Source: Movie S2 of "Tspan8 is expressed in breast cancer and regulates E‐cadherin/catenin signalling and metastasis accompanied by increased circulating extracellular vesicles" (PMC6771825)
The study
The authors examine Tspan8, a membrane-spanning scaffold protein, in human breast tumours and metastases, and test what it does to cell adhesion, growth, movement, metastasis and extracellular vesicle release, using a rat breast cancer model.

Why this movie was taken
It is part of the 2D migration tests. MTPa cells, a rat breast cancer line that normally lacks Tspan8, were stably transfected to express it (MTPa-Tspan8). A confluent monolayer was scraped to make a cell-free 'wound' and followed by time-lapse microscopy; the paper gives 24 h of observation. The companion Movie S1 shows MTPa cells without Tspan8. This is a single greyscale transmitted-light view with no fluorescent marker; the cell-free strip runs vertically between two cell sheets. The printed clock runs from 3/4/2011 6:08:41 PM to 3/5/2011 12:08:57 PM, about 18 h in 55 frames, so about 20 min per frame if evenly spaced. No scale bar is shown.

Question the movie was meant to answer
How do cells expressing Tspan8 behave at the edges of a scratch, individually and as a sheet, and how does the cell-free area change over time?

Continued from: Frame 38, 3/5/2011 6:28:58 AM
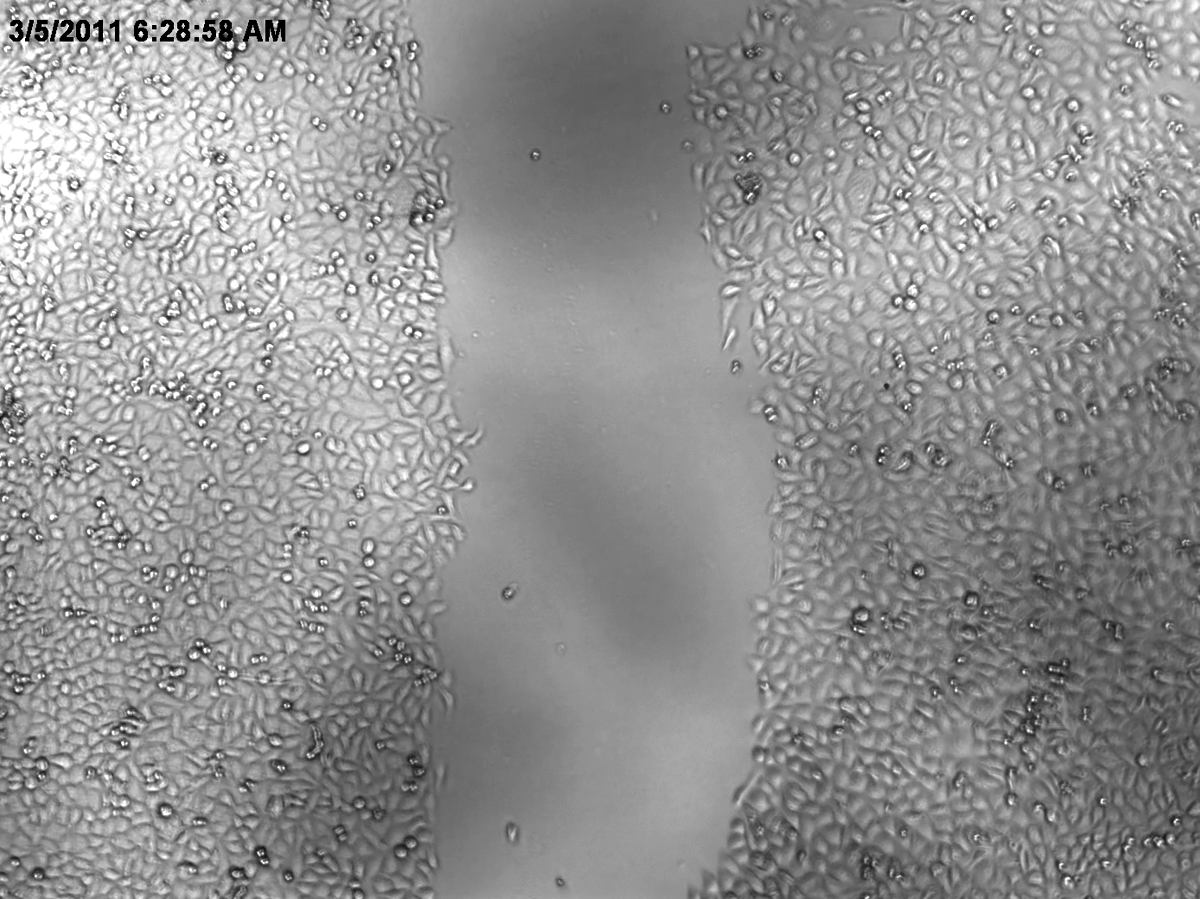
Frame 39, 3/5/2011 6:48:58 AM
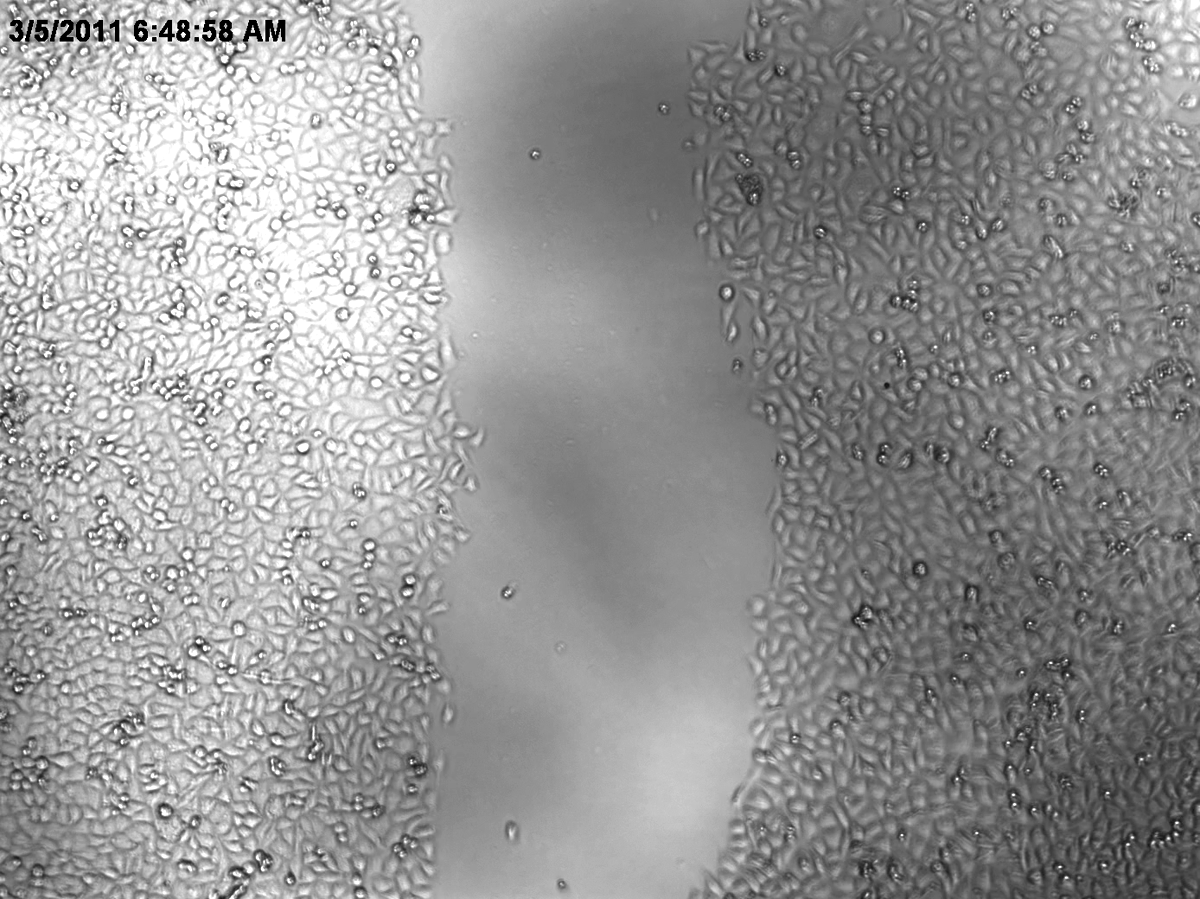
The Tspan8-expressing cells make no measurable advance in these 20 minutes, but an edge cell at the lower tip of the upper right group has stopped spreading and rounded up in place. It was flattened and tapered; now it is a compact, refractile sphere, while the slender cell just below keeps its shape and its orientation along the wound. Rounding this fast fits mitotic entry, when cells disassemble most focal adhesions and raise cortical tension, although detachment or early death could look the same until daughters appear. If it is mitosis, this cell cannot pull the front forward for now.

Slightly farther down the same margin, a rounded touching pair is flattening, as daughters do when they re-adhere after division. Proliferation therefore reaches the very edge, yet still does not visibly move it.

On the mid-left margin, the pointed cells still face the gap without gaining ground, so their outward turn has lasted but not yet become traction.

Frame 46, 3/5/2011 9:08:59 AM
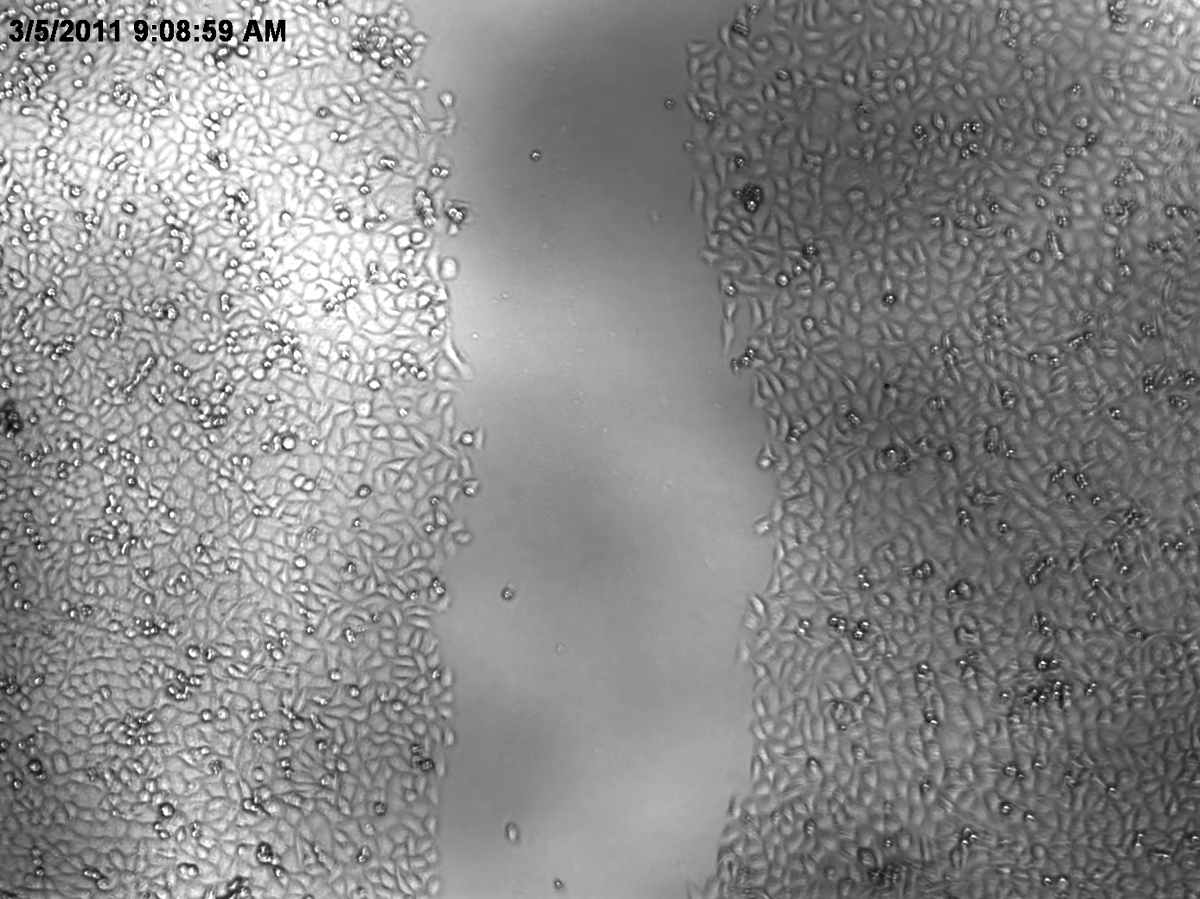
The Tspan8-expressing cells keep dividing right at the wound edge, which interrupts their outward turns, and the fronts gain only a fraction of a cell width in 2 h 20 min. The edge cell that rounded up at the tip of the upper right group stays round for about an hour and then becomes a touching pair at 7:48, so its rounding was mitosis. Among the outward-facing mid-left cells, one rounds up at 7:28 and is a pair by 8:08; another has rounded since about 8:48 and may be doing the same. Rounding here is therefore at least partly division, not failed adhesion: in other cells, focal adhesions are dismantled at mitotic entry so that the cell can round [PMC9106588].

Not every compact edge cell fits this. On the mid-right margin, a cell that lay along the edge turns outward over the first 80 min, then ends as a small, rounded projection with no follower. Just above it, a rounded edge cell bulges into the gap and stays rounded for at least two hours, too long for ordinary mitosis; poor adhesion, stalled division or early death fits better.

Below the upper right group, cells lying along the wound and those of the neighbouring margin now meet, filling most of the recess between them. Movement along the edge again fills hollows more readily than it carries the front outward.

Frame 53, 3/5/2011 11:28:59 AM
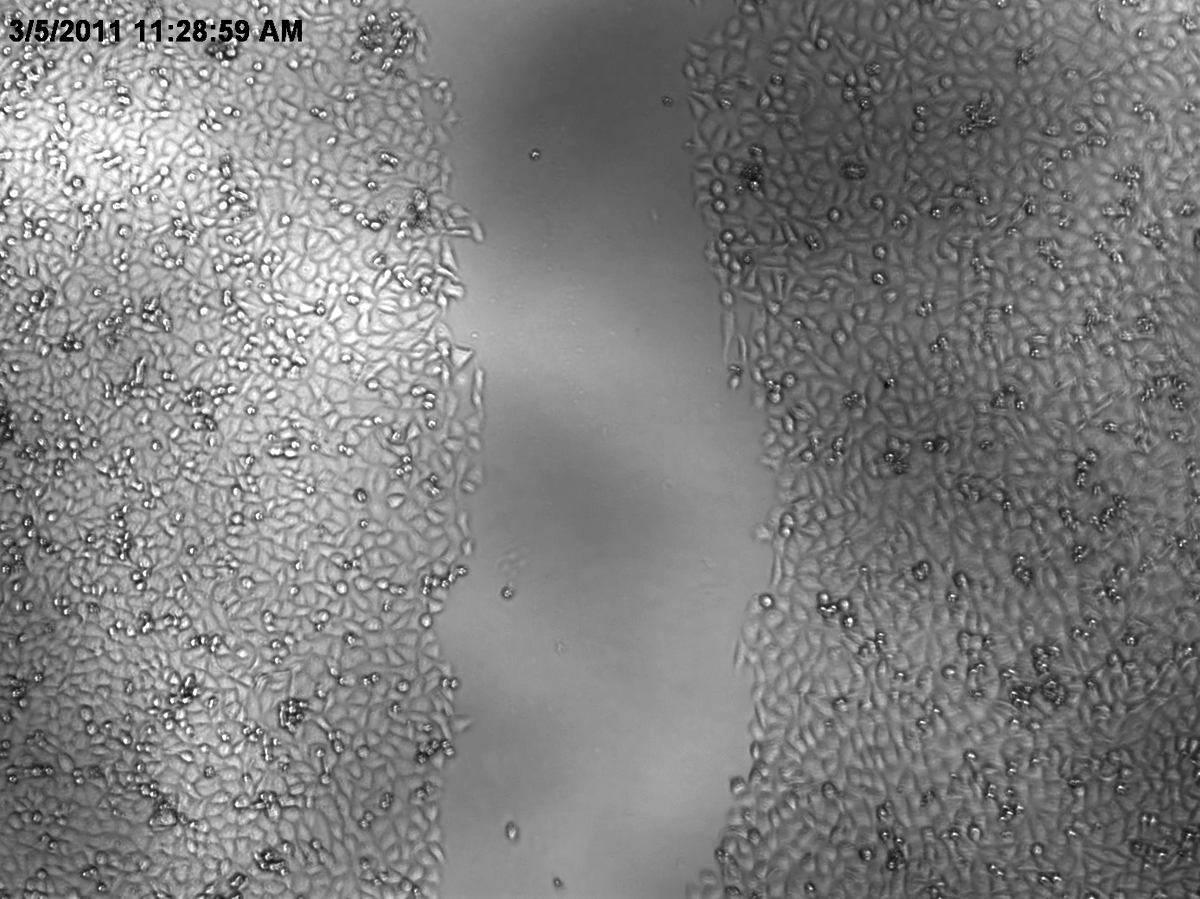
The Tspan8-expressing cells on the mid-left margin now step outward, giving the largest gain of these 2 h 20 min, yet it is still less than a cell width. One edge cell stretches into the gap and by 10:08 to 10:48 spreads a broad, fan-shaped front, probably an actin-driven lamellipodium. Below it, slender cells come to lie end to end along the wound ahead of the old edge, and others fill the pocket behind them. The outward turn is therefore partly kept, but as a new edge lined by parallel cells; by the end the fan has shrunk to a compact triangular cell at the same place. Cells can thus spread on the scraped surface; keeping an outward polarity, or being released by neighbours, is probably what limits them.

The rounded mid-left cell became a touching pair by 9:28 and re-flattened by 10:08, as daughters do, so it had been dividing. Higher up, beside a refractile cluster, an elongated cell extends outward by about 10:50 and is still there at the end.

On the right margin, the bulging cell that had stayed rounded flattens again by 9:48, with two spread cells at its place. It was therefore probably alive, although a slow division and a temporary loss of adhesion cannot be told apart. Slender cells still line the tip of the upper right group, and that front barely moves.

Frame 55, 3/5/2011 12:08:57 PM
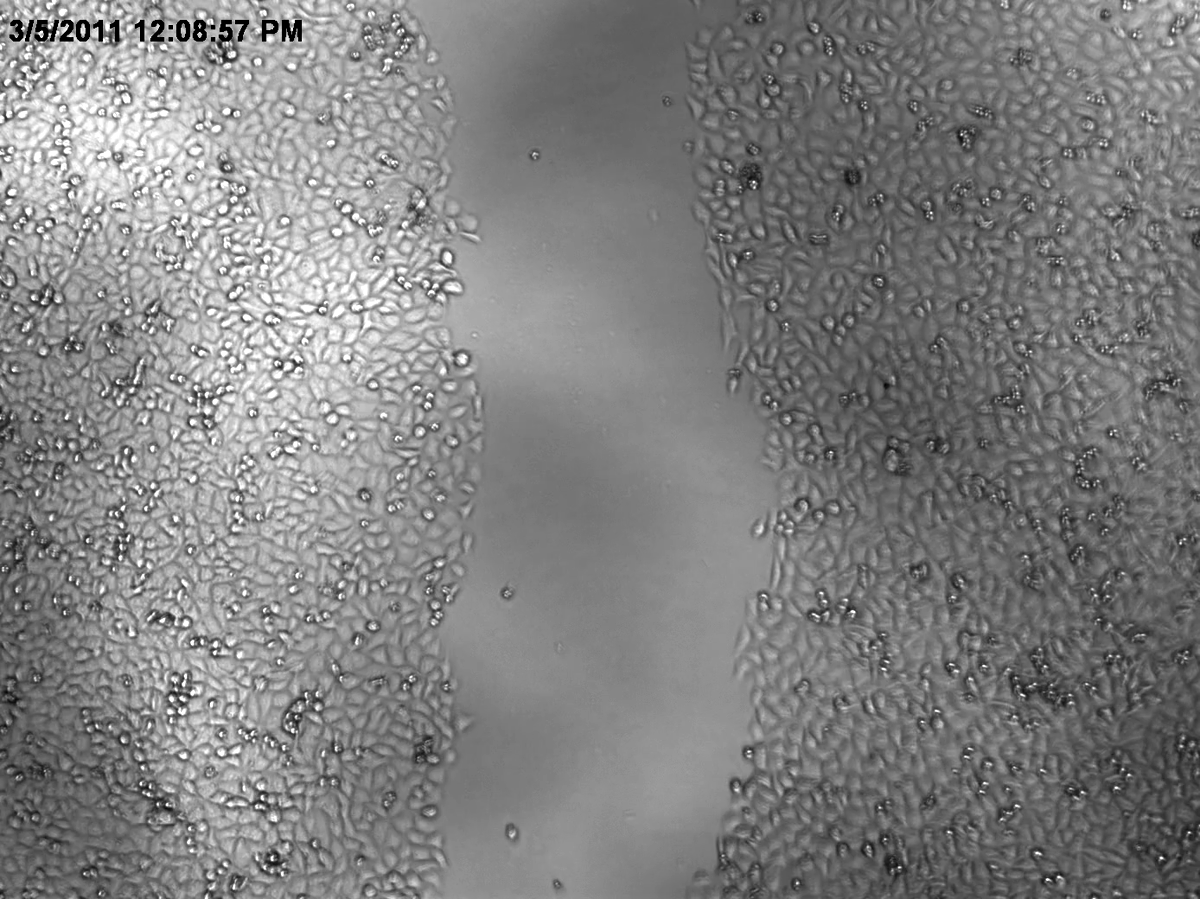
The Tspan8-expressing cells end the movie with the wound still open, and their latest outward turns on the left margin give no further advance. The triangular mid-left edge cell rounds up within 20 min and stays spherical for the next 20. This fits mitotic entry, but without daughters, detachment or early death remains possible. Higher up, the outward-reaching cells beside the refractile cluster give way to shorter, partly rounded ones, so that protrusion did not mature into lasting traction. Lower on this margin, a pointed cell still faces the gap without gaining ground, while on the right slender cells still line the edge.

Over 18 h, these cells filled recesses, divided and rearranged, while their fronts advanced slowly and mostly as loosely connected sheets with few single-cell excursions: about two to three cell diameters on each side along the upper two-thirds of the strip, and only one to two along the lower third. Motility is therefore present; persistent, coordinated outward polarity probably is not. In Movie S1, cells without Tspan8 have almost filled a gap by the same time. That fits slower closure with Tspan8, although one movie of each cannot show that Tspan8 is the cause.

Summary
These Tspan8-expressing cells adhere, divide and rearrange as two loosely cohesive sheets, but rarely turn outward motion into lasting advance. At 6:08 PM the margins are ragged, with a bay on the left, a notch on the right and open spaces inside the right sheet. By 8:28 PM the loosely packed upper right margin is moving into the gap, and by 11:48 PM followers have filled in behind it. Cells close the notch by about 2:08 AM, reduce the left bay to a slit by 4:08 AM, fill the spaces within the right sheet, and by 9:08 AM fill most of a recess below the upper right group. Edge cells repeatedly round up, become touching pairs and re-flatten, consistent with division at the front itself. From 6:28 AM mid-left cells turn outward and one spreads a broad fan at about 10:08 to 10:48 AM, but the gain stays below a cell width. By 12:08 PM the wound is still open. Small gains nevertheless add up: the strip is narrower by about a quarter along its upper two-thirds and about a seventh along its lower third. Weak or unstable outward polarity is the likeliest limit, with pull from neighbours possible.

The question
Largely, for these cells. They advance mainly as loose, connected sheets, with few single-cell excursions, and leave roughly three-quarters of the cell-free area at 18 h. Comparing 6:08 PM with 12:08 PM shows limited closure; 11:48 PM shows the early upper right advance and the shrinking recesses. The frames from 5:08 to 11:28 AM show edge cells changing between lying along the wound, pointing outward and rounding up to divide. Division continues, so closure is not purely migration.

In Movie S1, recorded over the same hours, cells without Tspan8 start with a gap of similar width if the magnification is the same. Their gap is down to about 60% by 4:10 AM and the sheets have met, apart from small patches, by 12:10 PM, with many thin, spindle-shaped cells out in the gap. The pair fits slower, more sheet-like closure with Tspan8. It is one movie of each, however, and the S1 sheets already contain more spindle-shaped and more refractile cells at the start, so replicates are needed. The effect also depends on cell type: Tspan8 left single-cell motility unchanged in one colorectal line, while knocking it down slowed wound closure in a rat pancreatic line [PMC6406856].

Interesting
1. Refractile rounded cells and clusters rise steadily, roughly two- to threefold per sheet area, by 12:08 PM. They could be mitotic, dying or shed by crowding; some clearly divide, but others stay round for hours. Movie S1 has more of them from the start and still closes, so they need not block migration. Phospho-histone H3, caspase-3 and viability staining of both lines would separate these.

2. Recesses fill while straighter fronts, often lined by slender parallel cells, move little. Edge curvature, tension along the margin or altered coating could explain this; in another epithelium, actin cables pull concave edges forward while convex edges crawl [PMC10482382]. I am confident of the pattern, not the mechanism. Removable barriers of defined shape, with actin and myosin imaging or inhibition, would test it.

3. At least three isolated rounded cells in the gap stay almost in place for 18 h without spreading. They may be dead, or the scraped surface may support spreading poorly. The late fan-shaped cell, and the closure in Movie S1, argue against a generally poor surface, so death or damage is likelier. Viability dye, and fresh cells seeded onto scraped, recoated and unscraped surfaces, would decide.

